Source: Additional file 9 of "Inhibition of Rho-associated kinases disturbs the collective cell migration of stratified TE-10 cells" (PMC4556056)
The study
The authors grow TE-10 cells, a line from a human esophageal squamous cell carcinoma, at high density on glass to form a multilayered (stratified) sheet. They scrape off about half of the sheet with a glass slide, film the remaining cells, and test what ROCK kinases and RhoA do, using inhibitors and siRNAs.

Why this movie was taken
It is the negative control of the siRNA experiments; cells received a non-silencing siRNA. Single panel, fluorescence only. Green is H2B-GFP, a histone fusion that marks nuclei; cell bodies and borders are not labelled. According to the methods, wide-field time-lapse images were taken every 15 or 30 min for 48 h, beginning 24 h after wounding; about 97 distinct frames fit 30 min, but the interval for this file is not stated. Many movie frames are repeats. No clock or scale bar is visible in the frames supplied.

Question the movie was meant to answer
How do the nuclei at the wound edge and further back in the sheet behave over time in control-siRNA cells, including any movement, changes in arrangement or divisions?

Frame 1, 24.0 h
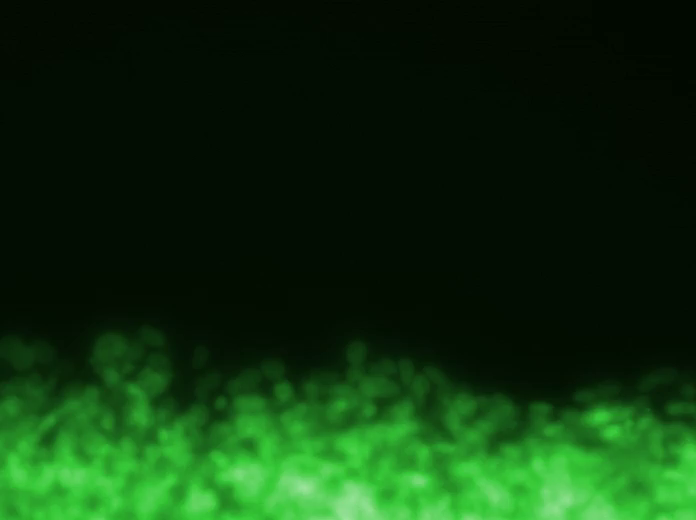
The TE-10 carcinoma cells form a stratified sheet with one free edge, where scraping removed their neighbours and exposed bare glass. Epithelial cells at such an edge generally extend actin-rich protrusions and pull on the substrate, while cadherin junctions and contractile actomyosin couple them to the cells behind. RhoA, partly through ROCK kinases, activates myosin II and so helps set tension, adhesion and rear retraction. The non-silencing siRNA should leave this pathway intact, so these cells provide the baseline against which knockdowns are judged. H2B-GFP marks chromatin, so nuclei report cell position, packing and division, but not protrusions or junctions.

Now, a day after wounding, the sheet thins toward its margin. Nuclei at the front are faint and separately visible, probably because they lie in one or few layers, whereas further back their signal merges into a bright mass, as expected when wide-field imaging sums stacked nuclei; uneven reporter expression could contribute. The front is already uneven: small groups of nuclei sit ahead of their neighbours, with recessed stretches between them. This could reflect unequal advance since wounding or a ragged scrape, and one frame cannot separate the two. No nuclei lie isolated far out on the glass, and I can identify no clear mitotic figures at this resolution.

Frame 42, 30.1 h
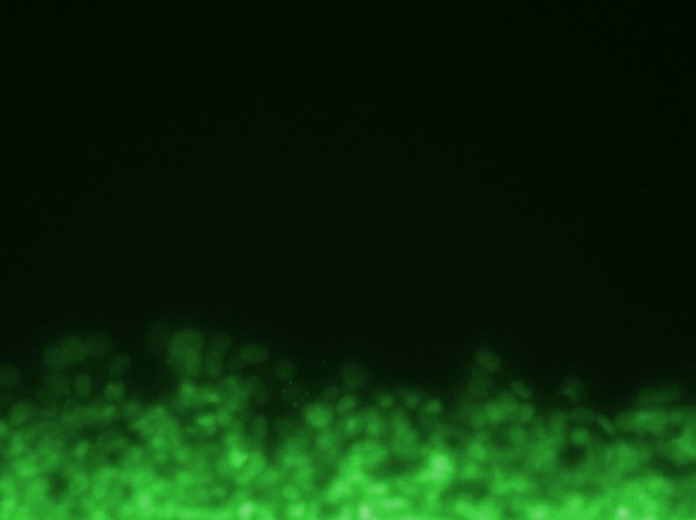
The control sheet already moves outward as a nearly coherent body, although the picture first suggests retreat. Particles stuck to the glass, seen in the paired phase-contrast film of this field, jump backward and sideways with everything else until about 27 h and then stay fixed. Measured against them, the forward nuclear cluster gains about two typical nuclear diameters in six hours. A distant leading nucleus gains slightly less while crawling even farther along the edge, so neighbours at the margin separate. Between 27 and 30 h, nuclei several rows back move about 80% as far as the margin. Junctions carrying marginal traction rearward would produce this; pressure from the crowded layers behind could add to it.

Division is under way. Chromatin condensing at the margin at 27.6 h forms a plate at 28.0 h and two parallel bars at 28.6 h, then ordinary nuclei occupy the place by 29.6 h, consistent with a completed anaphase. A second plate nearby follows less clearly. Tiny puncta in the recess beside the cluster may be chromatin fragments from dying cells or debris. The deep mass dims, but refocusing could explain that.

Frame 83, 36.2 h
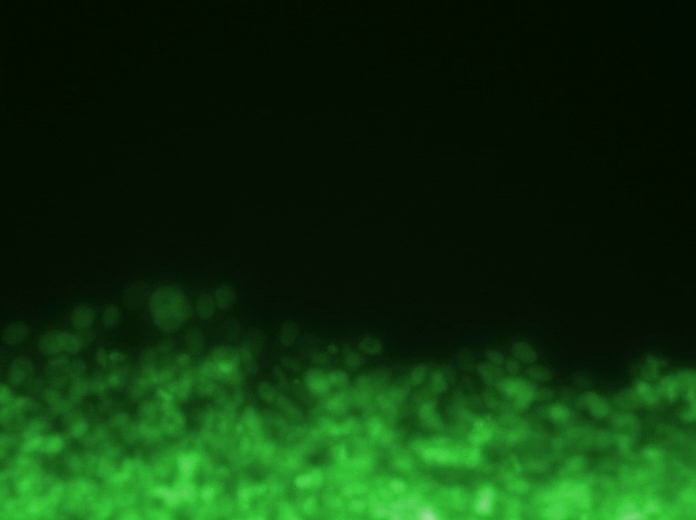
The control front keeps advancing, fastest on its outer flank. The prominent leading nucleus moves onto the glass by about one large nuclear diameter, while the far end gains roughly half as much. The glass itself is stationary, and nuclei several rows back move nearly as far as much of the margin, so cells behind remain coupled to those in front. Elongated nuclei in the recess fit crawling.

A large cell at the margin divides into three. Three overlapping nuclei that had travelled together disappear at 32.6 h into one condensed mass with similar total H2B-GFP, and phase contrast shows one big rounded cell around it: the cell was probably multinucleate. Its chromatin forms a Y at 33.2 and 33.7 h, then three separate masses at 34.3 h as the cell body cleaves into three lobes, a tripolar division. By 35.1 h the masses look like ordinary nuclei, though respreading hides whether all three daughters stayed apart. Earlier failed cytokinesis or fusion would supply several nuclei and extra centrosomes. In p53-deficient tetraploid mouse fibroblasts, inhibiting RhoA or ROCK reduced multipolar mitosis (PMC3208627), so this pathway could matter here, untested. The neighbour just behind divides normally, one bar at 34.3 h becoming two at 34.7 h.

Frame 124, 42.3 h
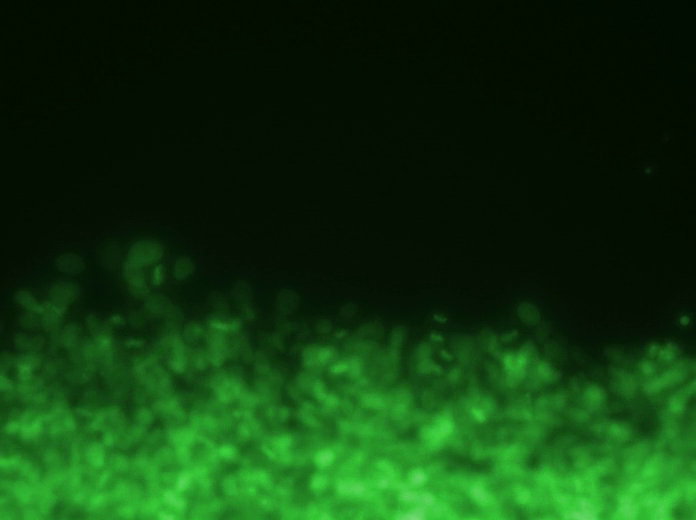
The control front continues onto the glass, and its cells divide as they advance. The large leading nucleus, now lobed or overlapped by another, gains about two typical nuclear diameters; most of the edge, including the far end, gains about one. Nuclei several rows back move nearly as far as the average margin, and the glass does not move, so the sheet is translating while its outer flank stretches ahead. Traction by marginal cells passed through junctions is the likely cause, with crowding behind as a possible helper.

Mitosis is clear. Paired condensed bars appear beside a marginal nucleus at the far end at 39.2 h. At the middle margin two neighbouring cells condense by 41.4 h, form plates at 41.8 h and show separating chromatids at 42.3 h. One pair separates roughly toward the free edge, which would put a daughter at the front. Next to the leader, a small neighbour has become a condensed bar at 42.3 h, probably a metaphase plate. Lower crowding may favour division here, but stacked nuclei hide mitoses farther back. One bright nucleus becomes an irregular clump from 40.2 h; refractile rounded cells there in phase contrast make death likelier than slow mitosis.

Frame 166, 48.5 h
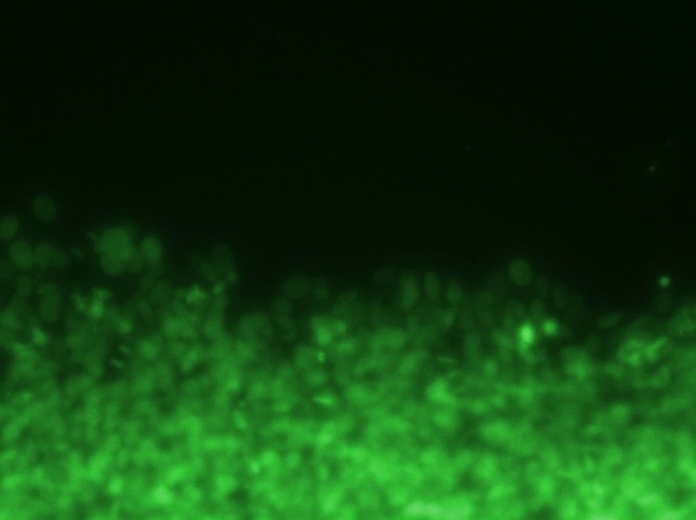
The control front now advances by changing leaders and recruiting more of its edge. The large leading nucleus nearly stalls after about 43 h, while the one on its outer flank moves steadily past it onto the glass. The middle and far end, which had lagged, also gain ground, and faint nuclei, several elongated toward the glass, appear at the margin. A speck on the bare glass barely moves, so stage drift explains little of this. Some bright patches behind also shift forward, suggesting that traction and junctional pull move several rows together, probably with RhoA/ROCK-controlled actomyosin transmitting the force.

The paired bars seen at 42.3 h at the middle margin are gone by 44.4 h, with ordinary rounded nuclei there, consistent with completed divisions. A new anaphase-like pair behind the former leader shows that division is not confined to the outermost row. Near the far end, a compact bright body appears at 44.4 h and persists, and a second brightens by 48.5 h. Without visible chromatid separation, dying condensed nuclei seem likelier than normal mitoses, but rounded or arrested cells remain possible.

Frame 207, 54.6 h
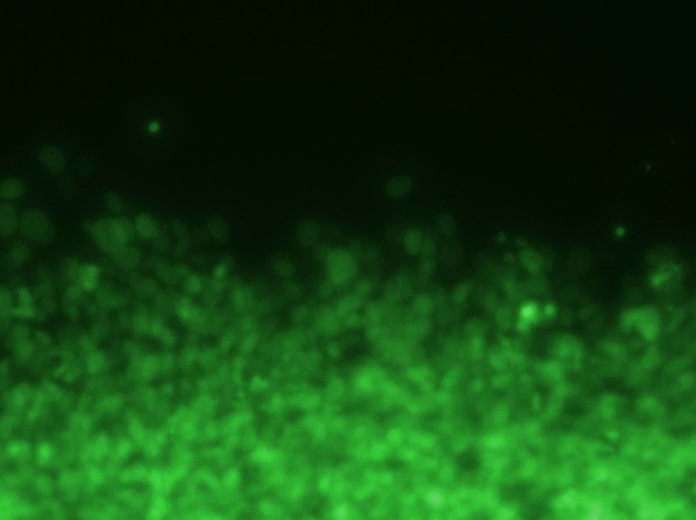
The control front keeps advancing, and its middle stretch, long a laggard, now produces the boldest leader. One marginal nucleus there surges forward between 49.6 and 50.6 h, then continues more slowly until a gap of more than a nuclear diameter separates it from its followers. Its unlabelled cytoplasm may still be attached, perhaps stretched by protrusion ahead of rear retraction. The nuclei behind also move onto the glass while the nearly fixed faint speck argues against drift, and the band behind looks looser, consistent with multilayer cells spreading into thinner layers. The outer-flank leader moves on while the former large leader hardly gains ground.

Paired bars behind that former leader disappear by 49.6 h, consistent with completed anaphase. The two bright bodies near the far end persist and ride forward with the sheet without separating chromatids; phase contrast shows refractile rounded cells there, favouring dead or arrested cells. A marginal nucleus nearby forms a branched chromatin figure at 53.6–54.0 h that resolves by 54.6 h into three bodies spaced around a triangle. This order fits a tripolar anaphase better than apoptotic fragmentation. A compact body on bare glass at 51.6 h was at the margin half an hour earlier and then drifts, probably a shed dead cell.

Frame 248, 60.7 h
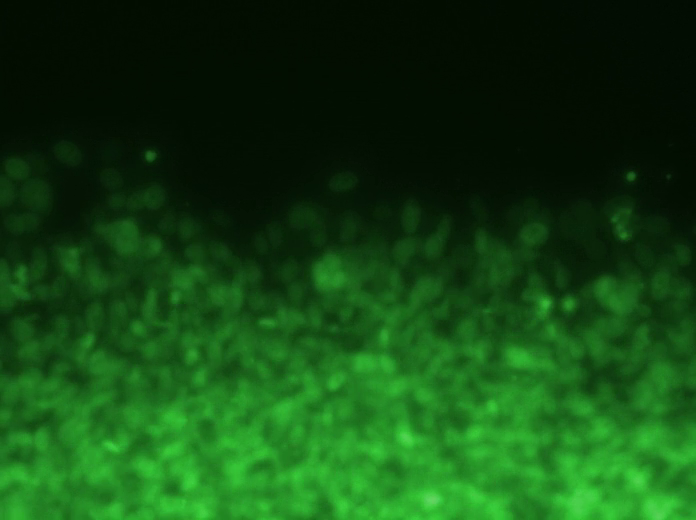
The control front advances more evenly as followers catch up with leaders. The middle leader stops moving outward and crawls sideways along the edge by about two nuclear diameters, so free space alone does not set its direction. Nuclei behind it come forward, several elongated toward the glass, narrowing its lead. At the outer flank the rival nearly stalls and the former large leader stays put, while smaller nuclei beside it move ahead and leave it behind the margin. Deep nuclei now move only about half as far as in the previous six hours, so the marginal rows increasingly spread ahead of the thicker sheet. Junctional pull and cell-by-cell crawling could both contribute.

Divisions continue at the edge. A plate at 55.7–56.5 h becomes two masses at 57.1 h while its rounded cell becomes two, and a plate behind the middle leader at 58.2 h yields two bars at 58.6 h separating toward the glass. One body of the earlier three-part figure expands into an ordinary-looking nucleus by about 56 h. Separate chromatin puncta appear at the far end from 57.6 h inside a rounded, granular body that phase contrast shows moving forward with the sheet, probably a dying cell. The two bright bodies no longer keep pace; the larger becomes distorted at 59.7 h and dims.

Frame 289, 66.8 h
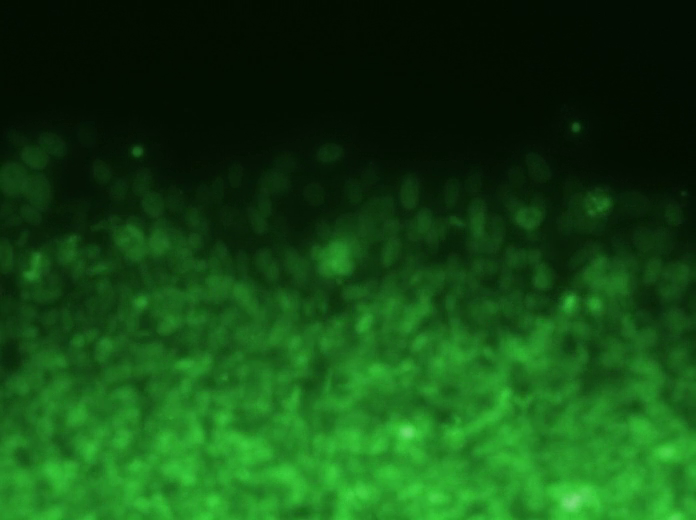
The control front keeps moving onto the glass, and the recess between its outer-flank group and middle leader is filling in. The middle leader barely gains ground until about 64 h, then moves outward by roughly one nuclear diameter; followers come up beside it, and a new elongated nucleus leads toward the far end. The outer-flank leaders gain little. Deep bright patches hardly move while the dense mid-band cluster shifts modestly, so the sheet probably spreads by a gradient of motion, led by marginal traction and followed by coupled cells.

Division continues behind the margin: a single bar at 64.7 h gives way to two bars flanking its place at 65.8 h, consistent with metaphase to anaphase, and a second bar farther along does the same between 65.3 and 65.8 h.

The far-end chromatin puncta gather into a rounder cluster inside a body that stays rounded and granular in phase contrast, so a dying cell riding on or between its neighbours is likelier than a spread living cell with micronuclei. The larger bright body rebrightens and elongates around 64 h before rounding again, probably by overlap with another nucleus; its partner stays compact.

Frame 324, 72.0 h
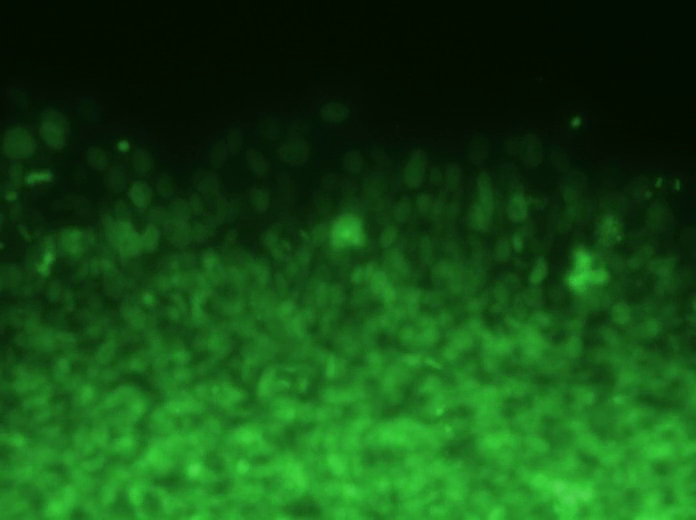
The control front keeps advancing, led again from the middle and the outermost flank. The middle leader moves steadily outward by more than a nuclear diameter and keeps ahead of its followers; large nuclei at the outermost flank also advance. The dense mid-band cluster follows over a shorter distance, while the bright lobed group that contains the former large leader stays put, now well behind the edge. With the glass stationary, this is real, graded spreading, fitting marginal traction passed partly through junctions.

Division is frequent in the freshly occupied rows. Behind the middle leader a nucleus becomes a plate at 67.2 h, two bars separating toward the glass at 67.8 h, and small daughter nuclei by 68.3 h. At the far end two cells divide between 69.3 and 69.9 h, and another passes from plate at 71.4 h to separating chromatids at 72.0 h. By 72.0 h a bright metaphase-like bar lies behind the outer-flank leaders.

The two far-end bright bodies converge with a neighbouring bright patch into a lobed clump that moves forward; rounded refractile cells there favour dying cells packed together, though overlapping nuclei contribute. The granular body with punctate chromatin dims and falls back after about 70 h, as a loosely held dead cell might.

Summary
A stratified TE-10 sheet closes bare glass by crawling at its margin while cells behind follow. Junctions and RhoA/ROCK-controlled actomyosin probably couple the rows, but H2B-GFP shows only nuclei. Once an early whole-field shift (24–27 h) is removed using particles fixed to the glass, the front advances throughout, by roughly ten nuclear diameters in 48 h and fairly steadily. At 27–30 h the rows behind move almost as far as the margin; after about 54 h deep nuclei slow while the margin continues, so a gradient of motion develops and a broad band of separately visible nuclei replaces the narrow early margin, consistent with multilayer cells spreading thinner. Leadership changes: the large outer-flank leader stalls at about 43 h and is left behind the edge, a middle nucleus surges ahead at about 50 h, and followers partly catch up by 60.7 h. Cells divide at and behind the margin from about 28 h onward, including two apparently tripolar divisions, while rounded bodies with compact or fragmented chromatin suggest some death. The front remains largely cohesive.

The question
The movie largely answers it for the exposed rows. Edge nuclei advance as an uneven, cohesive front (compare 24.0, 48.5 and 72.0 h), and because the glass is stationary after about 27 h, later motion is real. Rows behind follow, nearly as far at first and over shorter distances later, and marginal packing loosens (60.7 and 72.0 h). Divisions accompany spreading: plates give paired chromatids at 28.0–28.6, 41.8–42.3, 58.2–58.6, 64.7–65.8, 67.2–67.8 and 71.4–72.0 h. Stacked signal hides individual movement and division deep in the sheet. Speeds depend on the assumed interval, and this control alone cannot show what RhoA or ROCK does.

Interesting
1. A marginal cell with three nuclei rounds up at 32.6 h, shows Y-shaped chromatin at 33.2–33.7 h and separates three chromatin masses and three cell lobes at 34.3 h; a similar three-part figure follows at 53.6–54.6 h. I am confident of the first tripolar division, less so of the second. In p53-deficient tetraploid mouse fibroblasts, inhibiting RhoA or ROCK lowered multipolar mitosis (PMC3208627), so comparing its frequency after ROCK or RhoA knockdown, with centrosome labels and daughter tracking, would be worthwhile.

2. An unusually large nucleus leads the outer flank until about 43 h, then stays almost in place for the rest of the movie while smaller neighbours pass it. It may belong to a polyploid or multinucleate cell, or be several overlapped nuclei; confidence in its identity is low. With the middle leader's sideways crawl, this suggests leadership is temporary. In other epithelial sheets, followers help select leaders by pulling on them (PMC6110746); cell-border and traction imaging could test that here.

3. Bright chromatin bodies and puncta persist near the far end (44.4–72.0 h), often moving with the sheet. Paired phase contrast shows rounded refractile or granular cells at these places, so dead or dying cells held by the sheet are likeliest. Whether neighbours engulf them is unknown; caspase, membrane-integrity and lysosome reporters, with optical sections, would tell.

